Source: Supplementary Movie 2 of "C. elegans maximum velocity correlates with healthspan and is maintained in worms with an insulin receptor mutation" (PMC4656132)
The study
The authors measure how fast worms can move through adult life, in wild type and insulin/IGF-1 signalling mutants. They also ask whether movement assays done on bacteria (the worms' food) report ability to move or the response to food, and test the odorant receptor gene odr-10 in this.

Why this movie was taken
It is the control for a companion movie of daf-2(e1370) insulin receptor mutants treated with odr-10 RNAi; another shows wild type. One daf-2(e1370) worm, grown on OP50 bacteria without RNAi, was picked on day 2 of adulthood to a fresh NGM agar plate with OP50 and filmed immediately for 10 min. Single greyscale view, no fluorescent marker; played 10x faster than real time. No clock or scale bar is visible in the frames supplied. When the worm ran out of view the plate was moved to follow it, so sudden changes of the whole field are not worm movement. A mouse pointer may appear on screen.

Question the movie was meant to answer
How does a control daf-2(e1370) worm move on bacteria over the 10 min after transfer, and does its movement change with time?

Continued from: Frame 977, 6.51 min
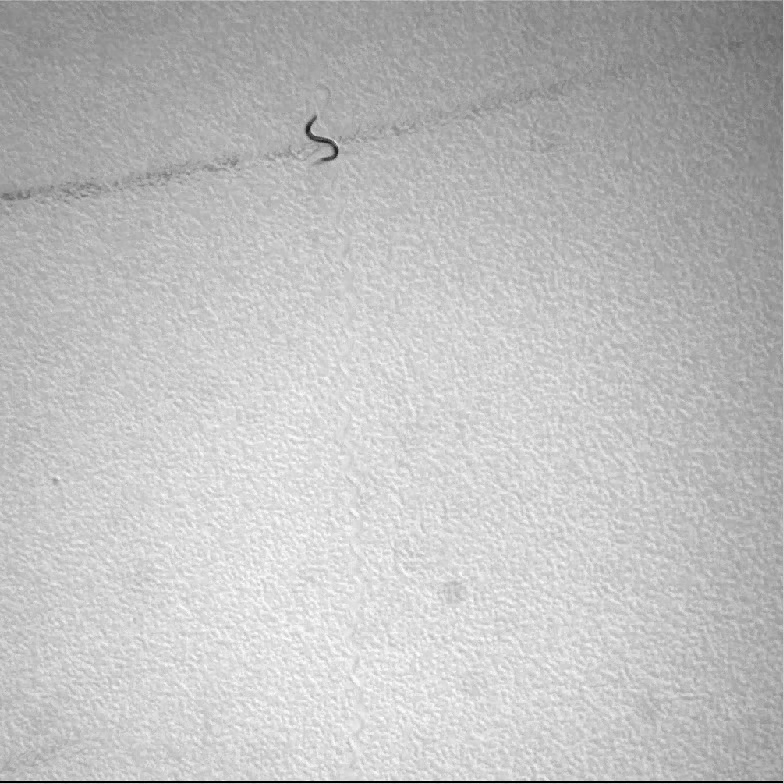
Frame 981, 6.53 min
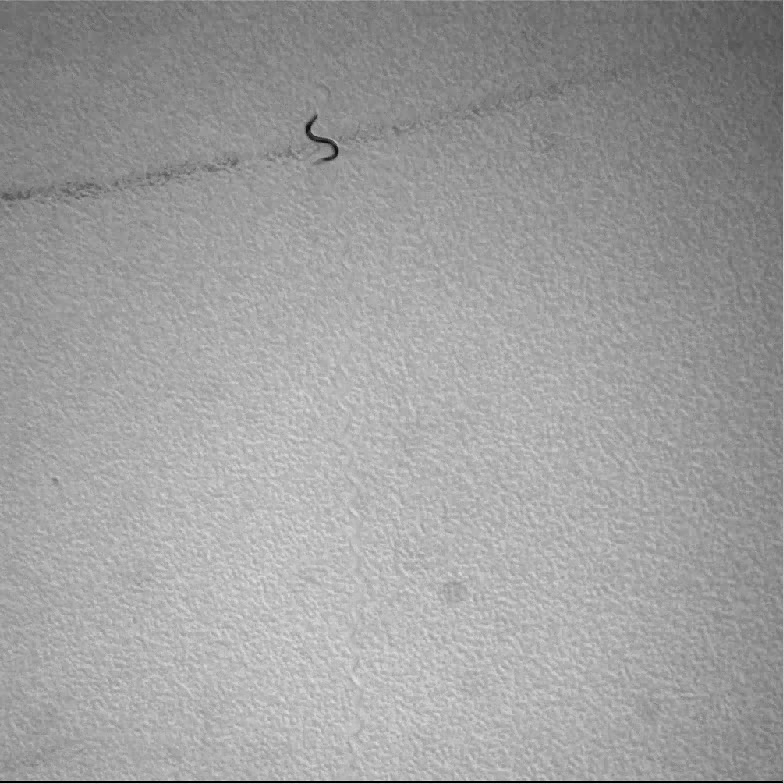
The mutant stays parked across the probable lawn border, with no step, turn or travelling wave in these 2 s. Its S-bends, its thin tail inside the line and its head hooked back beneath the body all keep their places. The near-stillness that began at about 6.10 min has therefore lasted roughly 26 s, longer than its earlier pauses of about 10 to 15 s. Those gave way to renewed movement, so this one may still be a pause within dwelling, but its length also fits a short quiet bout.

The whole field dims evenly, which is a lamp or camera exposure change and not a change in the bacteria or the worm's tissue. In other work, C. elegans avoids bright short-wavelength light through LITE-1. If the real illumination did fall, the worm shows no visible response so far, but 2 s is too short to rule out a later one.

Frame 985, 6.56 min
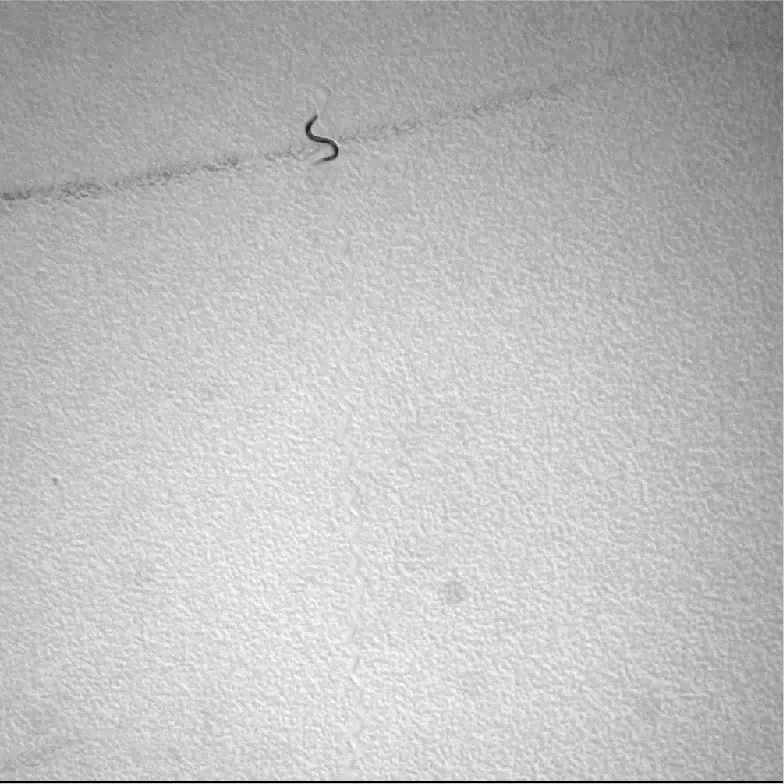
The mutant remains parked across the probable lawn border, with no step, turn or travelling wave in these 2 s. Its S-bends, the thin tail inside the line and the head hooked back beneath the body all keep their places, extending the near-stillness that began at about 6.10 min to roughly 27 s. This is still compatible with either a pause within dwelling or a short quiet bout, and feeding remains unresolved.

The whole field brightens again, so the dimming at 6.53 min was a brief lamp or camera fluctuation, and the old groove looks different only in contrast. If the light on the plate really changed, the worm neither withdrew its head nor reversed. That is only weak evidence about its arousal, because the change may have been in the camera alone and a light response can take longer than 2 s.

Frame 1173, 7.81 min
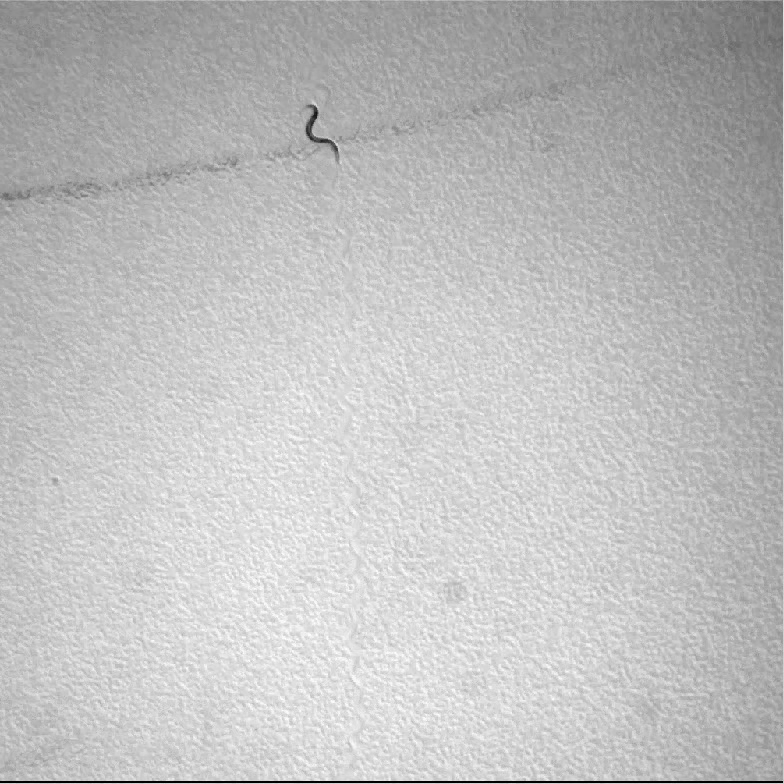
The mutant makes one brisk reversal, then parks again at the probable lawn border, so it is still dwelling. It stays nearly still until 6.80 min, about 40 s in all. Then within roughly 1 s the body slides about a quarter of a body length tail-first along its own bends: the head loses its backward hook and is drawn in toward the line, while the tail pushes farther inside and curls. That is about 0.2 body lengths per second, at least as fast as its run. After that the worm holds almost the same S-shape for about 50 s, with only a small outward swing of the head tip that is drawn back near 7.70 min.

The tail curls away from the old hook-shaped groove, so in reverse it is laying a new path instead of retracing that part of its track. In other work, such reversals come from AVA and related interneurons driving the A-type motor neurons.

A burst at running speed straight after a long pause shows that the motor system is ready but not being used. The long stillness fits dwelling or a quiet bout, and measures neither feeding nor maximum ability to move.

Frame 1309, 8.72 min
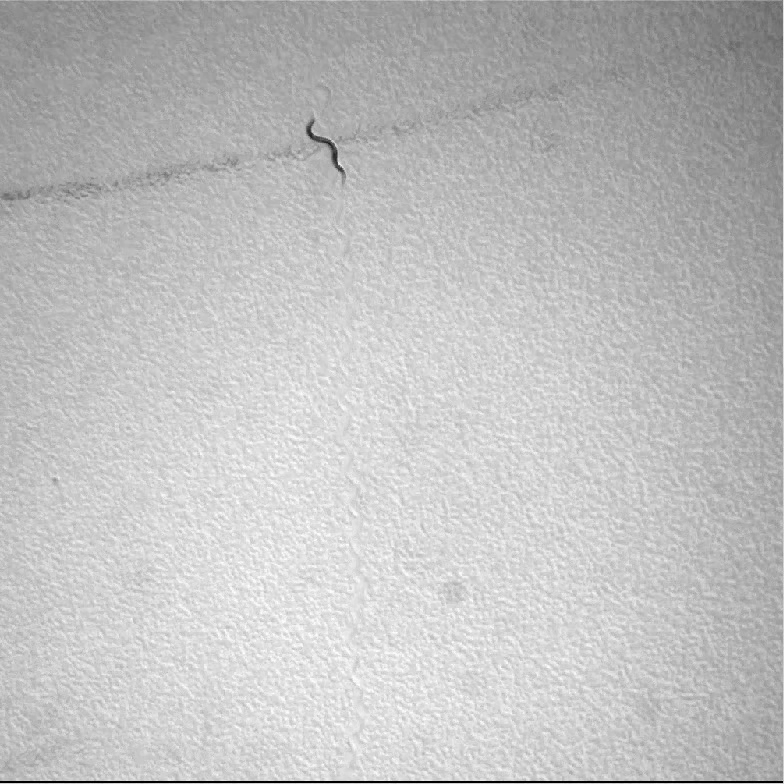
The mutant is still dwelling at the probable lawn border, now in another slow forward creep that carries it about a quarter of a body length outward, head first. The head extends beyond the line while the tail slips out of its curl along the body's own bends, so the whole body is sliding, not just the head probing. The shift builds up gradually from about 7.85 to 8.45 min, then nearly stops, and it roughly undoes the reversal of 6.80 min. At about 0.007 body lengths per second it is around twenty times slower than the run before the line.

This is weak forward drive, led by a head that makes a small new bend as it goes. The contrast with the reversal, which covered the same distance in about a second, suggests that the forward drive is held low here, not that the muscles are slow.

Continued shuttling argues against continuous quiescence. Low speed here, after a fast run minutes earlier, fits a behavioural response to food better than lost muscle capacity.

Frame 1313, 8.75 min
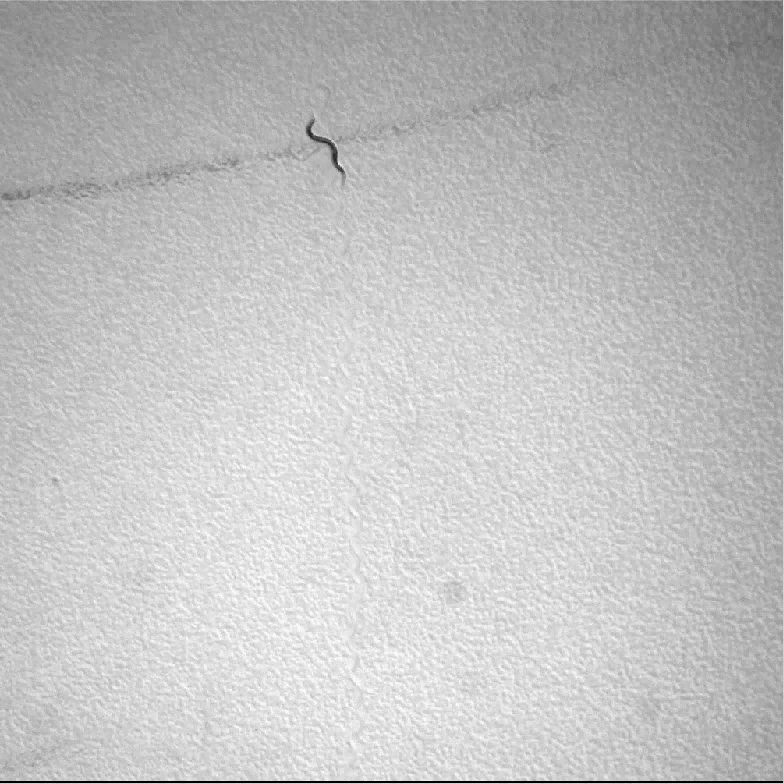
The mutant stays parked across the probable lawn border, with no step, turn or head swing over these 2 s. Its S-bends, its head outside the line and its tail inside it all keep their places, so the near-stop that began at about 8.57 min has now lasted roughly 11 s.

This interval cannot show whether the outward creep has truly ended: at its earlier pace the worm would have slid only about a hundredth of a body length, too little to resolve here. It does exclude a return to running, which would have moved the worm about a quarter of a body length. Strong forward or backward drive therefore remains off. A pause within dwelling or the start of a quiet bout would both fit, and the stillness does not show whether the worm is feeding.

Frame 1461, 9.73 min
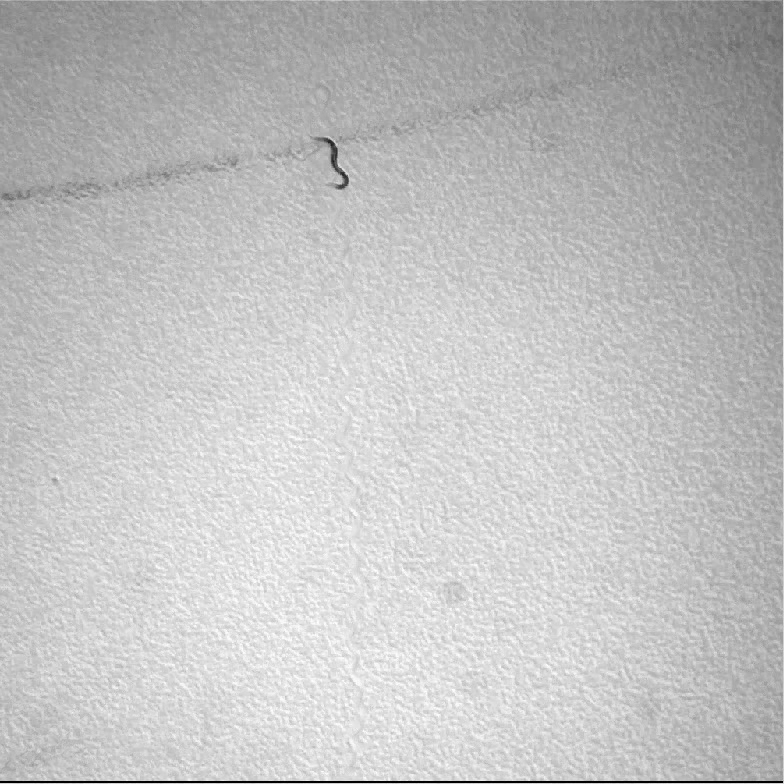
The mutant is still dwelling, but it resumes its slow forward creep and then bends its head sharply. Over about 48 s the tail slips out of its remaining curl and along the body's own path to the probable lawn border, while the head advances until about 9.55 min. The worm then slips back about a tenth of a body length by 9.58 min and edges forward again as the head curls. The net shift is only about 0.15 to 0.2 body length, again more than twenty times slower than the early run.

By 9.73 min the head is curled into a hook and the thin tail trails at the line. Forward drive is weak, and the hook is probably a local bend made by head motor neurons.

Most of the body now lies outside the line, so this may be a slow exit or more border probing. The new bend shows that the worm can still move actively late in the film; its low speed probably reflects behavioural state more than lost capacity.

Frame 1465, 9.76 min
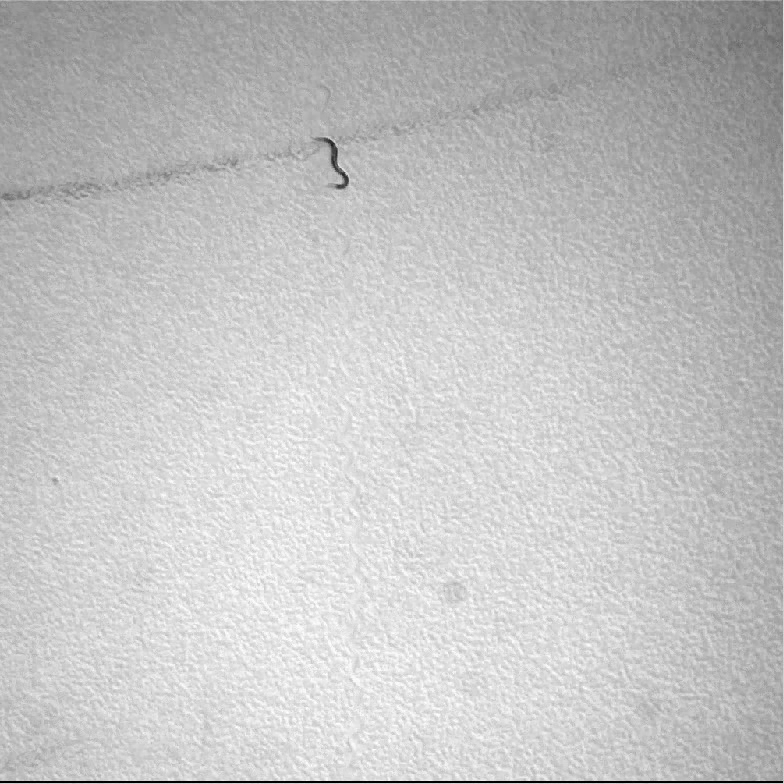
The mutant stays parked at the probable lawn border, with no step, turn or travelling wave over these 2 s. Its mid-body bends, its hooked head and its thin tail at the line all keep their places, so the hook neither deepens into a turn nor straightens into renewed crawling.

At the pace of its recent outward creep, the worm would have slid only about a hundredth of a body length, so very slow forward or backward drive could continue unseen. A return to running would have shown, which means that strong locomotor drive remains off and the worm is most likely still dwelling. A slow exit from the food has not yet become a departure. Feeding is still unresolved.

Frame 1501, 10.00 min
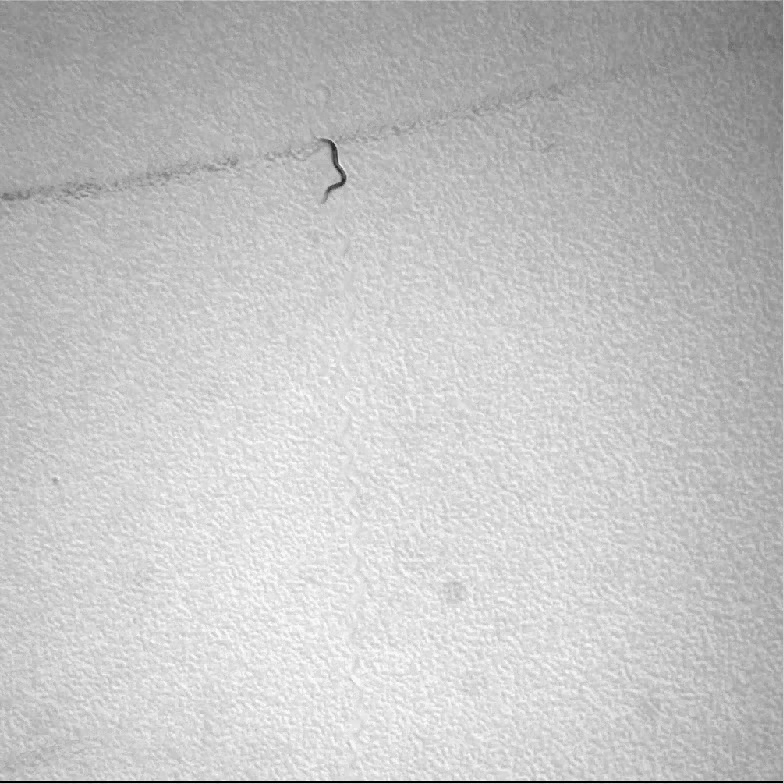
The mutant ends the film still dwelling at the probable lawn border, but its head stays active. Over about 7 s, to 9.88 min, the hook opens and the head tip swings outward by about a quarter of a body length, adding a bend of the opposite sense. It then holds this pose to 10.00 min. The tail stays at the line, drawing in by a few hundredths of a body length at most, so this is mainly local bending with at most a slight outward slide.

Opposite bends made in succession by the head, while the body stays parked, fit head and neck motor neurons steering without a strong travelling wave.

Overall, this worm ran fast until about 1.37 min, then shuttled near the line, mostly slowly but with brief reversals at or near running speed. Its later low speed therefore probably reflects behaviour near food more than lost capacity, but one worm cannot show whether ODR-10 contributes.

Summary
A crawling worm passes alternating dorsal and ventral muscle contractions along its body. In other work, food-sensing neurons and modulators such as dopamine and serotonin determine how strongly this motor circuit is driven. The first 8 s of the film are a repeated still image. This daf-2(e1370) adult then ran forward at about 0.08–0.15 body lengths per second, through the plate shift at about 0.85 min, until it had crossed a dark line by about 1.37 min. The line is probably the OP50 lawn edge. There the sustained run stopped, and the worm stayed within about a body length of the line to 10.00 min.

It shuttled just inside the line until 2.78 min, then made an omega turn between 2.78 and 3.06 min that pointed its head back at the line. Afterwards it alternated near-still bouts with head bending and shuttling of about a quarter body length. Forward creeps were slow (4.28–5.22, 7.85–8.45, 8.75–9.55 min). The larger reversals, at 4.15–4.18 and 6.80 min, were quick. The head was still bending actively near the end, so the motor system was not disabled.

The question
This worm moves in two phases: a fast run, then slow, intermittent movement. The movie shows that change clearly (run, 0.13–1.37 min; near the line, frames at 2.80, 4.03, 7.81 and 10.00 min). It explains the change only partly. The abrupt slowing at the line, with a fast turn and quick reversals afterwards, favours a behavioural response to food over lost muscle capacity. Other work agrees: daf-2(e1370) crawls at about half wild-type speed on food but about three times faster five minutes after leaving it (PMC4875951). However, crossing the line and fading arousal from picking coincide, and the agar looks alike on both sides, so which side carries bacteria is inferred mainly from the slowing. If the run was off the lawn, movement on food was slow almost throughout. In the companion films the odr-10 RNAi worm kept travelling at about 0.07–0.12 body lengths per second and the wild type at about 0.14–0.2, in every minute. That contrast fits a role for odr-10, but with one worm each and no matching line crossing in the RNAi film it cannot establish one.

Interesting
1. The worm lingered at the line for over eight minutes instead of moving inward, and turned its head back to it. Border preference, perhaps driven by oxygen or bacterial thickness, could explain this (low confidence). Filming many worms on lawns of even and thick-edged bacteria, at different oxygen levels, would test it.

2. Near-still bouts lasted up to about 50 s (6.86–7.68 min), with only slight movement of the head tip. They could be feeding pauses or daf-2 quiescence. The stillness is clear, its cause is not. Imaging pharyngeal pumping at high magnification, with a gentle touch to test arousal, would separate these, and daf-16; daf-2 worms would test DAF-16 dependence.

3. Forward creeps near the line were about twenty times slower than the run, yet the reversal at 6.80 min covered about a quarter body length in roughly 1 s, at least as fast as the run. Food may hold down forward drive while leaving the backward circuit able to fire in bursts (high confidence in the asymmetry, low in the mechanism). Higher resolution with calcium imaging of AVA and AVB on and off food would test it.

